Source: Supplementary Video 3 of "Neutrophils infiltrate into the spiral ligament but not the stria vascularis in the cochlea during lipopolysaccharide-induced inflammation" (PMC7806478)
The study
The authors surgically expose the cochlea of living, anaesthetised mice, provoke inflammation by injecting lipopolysaccharide (LPS) through the eardrum into the middle ear, and film immune cells in the cochlear lateral wall, which includes the stria vascularis and the spiral ligament.

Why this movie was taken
It shows the lateral wall of a LysM-GFP mouse 2 days after LPS; other movies show an untreated mouse and 1 day after LPS. Green: LysM-GFP cells, mainly neutrophils, with some dimmer monocytes or macrophages. Red: blood vessels filled with injected Texas Red-dextran. Broad blue area: second-harmonic signal from the cortical bone. A thin blue line is a track added by the authors to follow a selected cell. Single panel. Stacks of 50-58 planes, 1 µm apart, were taken about once a minute; the printed clock runs from 0 to 20 min 41 s. Scale bar 20 µm. The two lateral wall regions are not labelled.

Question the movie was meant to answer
Where are the green cells relative to the vessels at this stage, and do they move, and how?

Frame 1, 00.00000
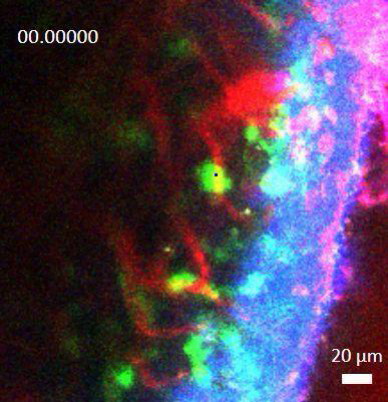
The cochlear lateral wall lies just inside the bony shell. Its stria vascularis generates the endocochlear potential, while the spiral ligament behind it, next to the bone, recycles potassium back to the stria (PMC10937559). Tight endothelium, backed by pericytes and resident macrophages, normally limits what enters from blood; 48 h after middle-ear LPS, other workers found these capillaries leakier to albumin (PMC4376743). In other tissues, LPS also triggers endothelial adhesion molecules, so neutrophils arrest, crawl along the vessel wall and cross it. This movie asks how far that has gone two days after LPS, and whether the cells still move.

Myeloid cells already occupy this wall, both at vessels and away from them. Untreated cochleae also hold some LysM-GFP cells, so presence alone does not prove recruitment. The tracked LysM-GFP signal partly overlaps a capillary; another cell lies along the lower arm of a capillary branch point, with a dimmer body at the junction itself. Others sit between vessels or cluster against the bone, probably outside the circulation. Overlap alone cannot separate cells inside a vessel from cells hugging its outside. The tracked signal measures about 26 by 19 µm, large for one rounded neutrophil, so it may be a spread cell, a macrophage or two cells together. Dextran fills thin capillaries, so plasma has reached them; the broad dextran-filled patch near the bone could be a wider vessel or local leakage. Motility cannot yet be judged.

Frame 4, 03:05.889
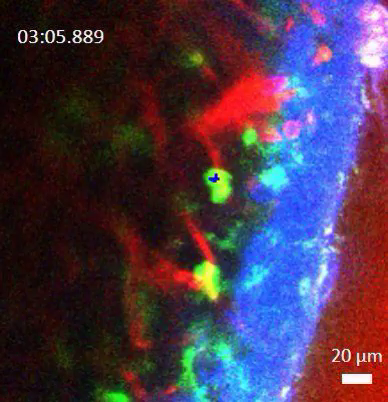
A LysM-GFP cell crawls along the lower capillary arm to the branch point. It stretches along the arm until it meets the dimmer body already at the junction, then gathers there, its centre moving about 17 µm along the vessel in three minutes. Dextran now shows in the segment it vacated, so the cell moved relative to the vessel. Reaching forward and then drawing in the rear is amoeboid migration, driven in neutrophils by actin at the front and myosin at the back. At roughly 5-6 µm/min, it fits crawling better than carriage by blood flow, though whether it is inside or outside the wall remains open. Once the two bodies merge, their outlines cannot be told apart.

The tracked signal is more likely two touching cells than one. A lobe mostly clear of dextran lies beside another overlapping the capillary; the second extends along the vessel and then draws back. Together they cover about 22 µm, while the track stays within a few micrometres, so the tracked cell is probably adherent and probing. The capillary below and the lower loop fade, but the bone profile also changes, so a shift in imaged depth could explain this without lost perfusion.

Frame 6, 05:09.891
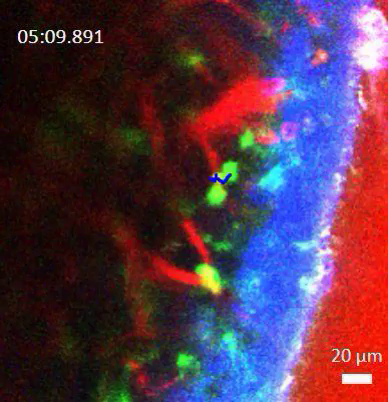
The tracked myeloid cell parts from its neighbour and crosses to the bone-facing side of its capillary. A lobe first pushes out sideways toward the bone, and a minute later there are two compact bodies about 19 µm apart, which confirms that two cells had been touching. Each is now roughly 13-14 µm across, a size that fits a slightly spread neutrophil, and their combined area roughly accounts for the earlier two-lobed signal. Division is unlikely in such mature cells.

The track covers about 12 µm in two minutes, so a nearly stationary cell has switched to amoeboid crawling at about 6 µm/min. Its body now overlaps little dextran, and the cell left behind only slightly more. The tracked cell is probably outside the vessel, sliding past it above or below, but no passage through the wall is visible; it may already have been perivascular.

The merged signal at the branch point has paused and become more compact, as crawling leukocytes often do. Dextran remains clear in both capillary arms leading to it, which argues against its having stopped their perfusion.

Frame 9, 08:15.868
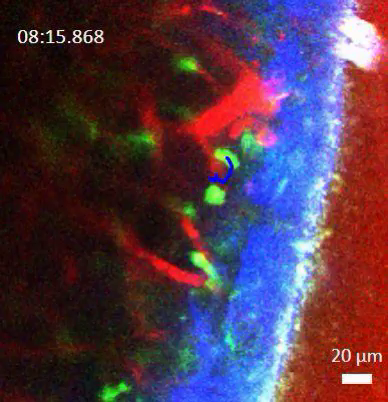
The tracked myeloid cell is now crawling along the outside of a capillary, most likely in the perivascular space. It advances toward the wide vessel, covering about 11 µm in the first two minutes and then almost stalling as it bends into a crescent around the dextran-filled segment. Dextran inside the curve, with little overlap, fits a cell wrapping the vessel better than one plugging its lumen. The neighbour stays round and in place, so cells a few micrometres apart behave differently, perhaps through different adhesion or activation.

At the branch point, LysM-GFP signal ends its pause and extends up the upper capillary arm, while a dimmer part remains at the junction. The cell that came in along the lower arm may therefore be leaving along the other one, although the merged bodies leave its identity uncertain. Such a turn suggests local probing rather than a steady pull from one chemoattractant source. Its dextran overlap falls as the imaged depth shifts, so this does not prove exit. Both arms keep their dextran.

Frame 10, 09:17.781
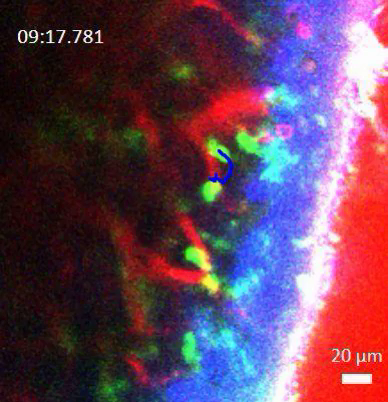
The tracked myeloid cell ends its near-stall and crawls again, straightening from a crescent into an elongated body and advancing about 7 µm in a minute. It still follows the flank of the capillary that runs up to the wide vessel. Resuming the same course fits contact-guided perivascular crawling, perhaps along basement membrane or pericytes; in inflamed muscle venules, neutrophils do crawl on pericyte processes after crossing the endothelium (PMC9672103). Its former neighbour stays compact and shifts by only a few micrometres, no more than nearby vessels do, so it is probably still anchored.

At the branch point, LysM-GFP signal now forms two clear lobes, one beside the upper arm and one overlapping dextran at the junction. This is what two parting cells would look like: the mobile one moves up the arm and the other stays where a body sat from the start. Transmigration is not shown.

Many LysM-GFP bodies appear together along the bone, while the bone edge and the dextran signal beyond it brighten in the same minute. Arrival that fast is implausible; a change in depth or brightness more likely reveals resident or previously recruited cells. Dextran outside the bone also rises in an untreated cochlea, so it is no sign of an LPS-induced leak.

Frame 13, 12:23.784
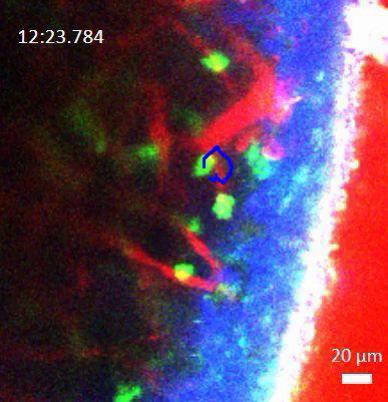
The two mobile myeloid cells now give the best evidence so far for life outside the vessels. The tracked cell crosses the upper end of its capillary and gathers on the opposite flank. It seems to pause in the first minute only because the tissue shifts the other way; relative to its former neighbour it travels about 8 µm, then about 11 µm in the next minute, before slowing. The capillary's dextran remains visible inside the looping track, so the cell is probably rounding its outer wall. This turn weakens my idea of a steady course along one flank, and fits local perivascular patrolling.

At the branch point, one LysM-GFP cell pulls off the upper arm, rounds up in the gap, then reaches the lower arm, averaging roughly 5 µm/min after allowing for drift, with most of the distance covered in one minute. In the gap its dextran overlap nearly vanishes. Crossing between arms suggests interstitial amoeboid crawling, although its exit from blood was not seen. A separate body stays at the junction.

The former neighbour remains compact and mostly drifts with the tissue. The brighter cell beside the upper capillary was already dimly visible, so changing depth explains it better than recruitment.

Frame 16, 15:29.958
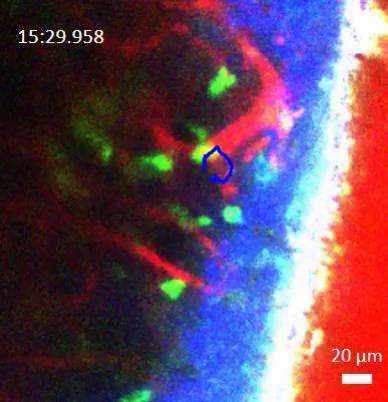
The myeloid cells keep patrolling vessel surfaces, and the tracked cell now turns back. It first stretches down the capillary's flank, then climbs roughly 10-12 µm in a minute and spreads over the junction where the wide vessel meets finer branches. It has slowed there, probably adhering. Its strong dextran overlap could mean lying above or below the vessel. Neutrophils re-entering vessels have been filmed in LPS-inflamed brain (PMC7753044), but given this cell's earlier route around the outside, re-entry is less likely here and is not shown.

The cell that reached the lower arm slides across it and emerges on the opposite side, nearly clear of dextran, while the arm stays filled; its centre is now about 11 µm from the vessel's midline. Since it came from the gap, it probably passed over or under the capillary, so dextran overlap is a weak sign of a luminal position.

The cell near the upper capillary changes from compact to lobed and, between 13:25 and 14:27, shifts about 9 µm beyond the drift, from overlapping that capillary to lying beside it. The former neighbour remains rounded, so activity is still uneven. The wide dextran patch has kept a bounded, branching shape, favouring a vessel over leakage.

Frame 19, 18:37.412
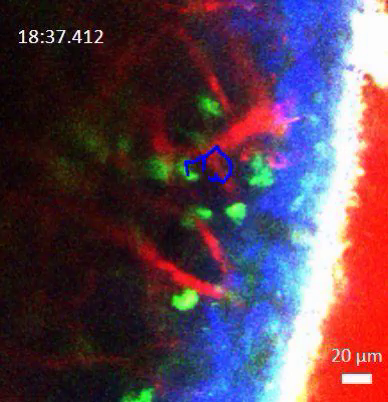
The tracked myeloid cell leaves the vessel junction and crawls into the gap beside it, so its dextran-overlapped stop was a temporary attachment. It moves away from the bone, then turns along the gap, at roughly 5-10 µm/min. The vessel's dextran stays behind as the overlap disappears, which supports an extravascular cell that alternates between vessel surface and interstitium. Its signal is reduced to a crescent, partly because the drawn track covers it and probably also because it has moved partly out of the imaged depth.

The cell past the lower arm compacts, moves further into the tissue, then turns back: its centre goes from about 11 µm to 16 µm from the arm's midline by 17:34, then returns to about 13 µm as it spreads into a bean shape. It is thus free of the vessel for several minutes.

The cell near the upper capillary rounds up and becomes irregular again. Most of its apparent displacement is shared by the capillary beside it, so it is probably probing in place.

The former neighbour stays in place with only a small point forming, so it remains anchored. The lobed LysM-GFP patch by the bone stands out more as the bone signal weakens, which probably reflects depth rather than recruitment.

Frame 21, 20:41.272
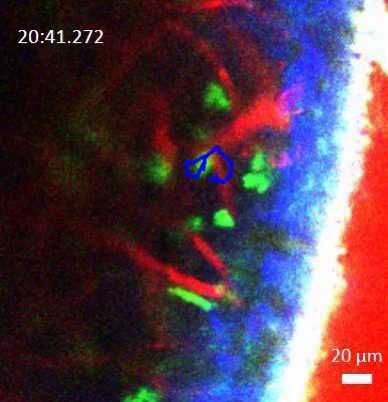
The tracked myeloid cell doubles back to the vessel it had just left. It spreads in the gap for about a minute, then stretches toward the junction, covering about 12 µm in the last minute and closing a second loop in its track. This favours local patrolling over directed departure.

The cell beside the lower arm transforms most. It first draws closer to the arm while changing from bean-shaped to lobed, then within a minute becomes a straight rod about 32 µm long and 6-7 µm wide, parallel to the capillary. A narrow dark gap separates it from the dextran, so it is probably stretched along the outer wall by contact guidance; squeezing into an unfilled neighbouring channel is also possible.

The lobed patch by the bone resolves into a dim part and a bright, reshaping body, probably several cells. The former neighbour stays compact. By the end, mobile cells mostly work around dextran-filled vessels, but no crossing from blood was seen.

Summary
The lateral wall's stria vascularis generates the endocochlear potential. Two days after LPS, LysM-GFP cells, probably mostly neutrophils, already occupy the tissue around dextran-filled vessels. In the first 3 min, one crawls along a capillary arm to a branch point, where it meets a second body; the tracked cell stays nearly in place, touching a neighbour. By 05:09 the tracked cell separates from that neighbour and crosses to the bone-facing side of its capillary. It then follows the capillary toward a wide vessel (08:15-09:17), rounds its end by 12:23 and reaches the vessel junction by 15:29. It enters the adjacent gap by 18:37 and doubles back by 20:41. It averages about 6 µm/min, with stalls and one-minute bursts of roughly 10-12 µm, in amoeboid fashion, and its path is looped rather than directed. A cell from the branch-point region pulls off one capillary arm, crosses the gap to the other (12:23), passes it (15:29), moves about 16 µm from its midline (17:34) and ends as a rod beside it (20:41). The former neighbour barely moves. Main vessels keep their dextran. I saw neither obvious leakage nor a cell crossing a vessel wall, although leakage has been measured at this stage by others (PMC4376743) and a small one could be missed here.

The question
The movie answers partly. Movement is clear: some cells crawl, stall, turn back and change shape, while others stay put. The mobile cells mainly work around vessels and in the gaps between them. The best evidence is the tracked cell's loop around a capillary (09:17-12:23), the gap crossing (12:23), emergence beyond a still-filled arm (15:29), and the rod separated from dextran (20:41). Position relative to the wall is inferred, because overlap can come from cells above or below a vessel and no endothelial marker is shown. Exit from blood was not seen, and cells at the branch point touch, so identities there are uncertain. Untreated cochleae also contain LysM-GFP cells, so not every cell here need be a response to LPS. Stria cannot be told from ligament, although the tissue next to the bone should be ligament.

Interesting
1. The tracked cell circles its capillary and loops again in the gap. In the image it ends only about 12-15 µm from its start, but the tissue also shifts, so relative to nearby vessels and its former neighbour it ends roughly 20-30 µm away. This is still short for a path of over 100 µm, and could mean local patrolling without a dominant chemoattractant gradient. Moderately sure, from one cell. In LPS-inflamed brain, neutrophils also kept moving within about 20 µm (PMC7753044). Drift-corrected 3D tracking of many cells, with and without CXCR2 blockade, would test it.

2. The cell beside the lower arm becomes a rod about 32 µm long, parallel to the capillary. It may be guided by basement membrane or pericytes, or confined in an unfilled channel. The shape is clear, but the cause is a guess. Labelling endothelium, pericytes and laminin, and reslicing the stack, would separate these.

3. The former neighbour stays compact while cells nearby crawl. It could differ in adhesion or activation, be dying, or be another cell type. Earlier cochlear injury studies found monocyte-lineage cells, not neutrophils, in this wall (PMC4274906), so identity matters. Moderately sure it is anchored, not why. Ly6G, a macrophage reporter such as CX3CR1 and a viability dye would identify it; integrin blockade would test adhesion.

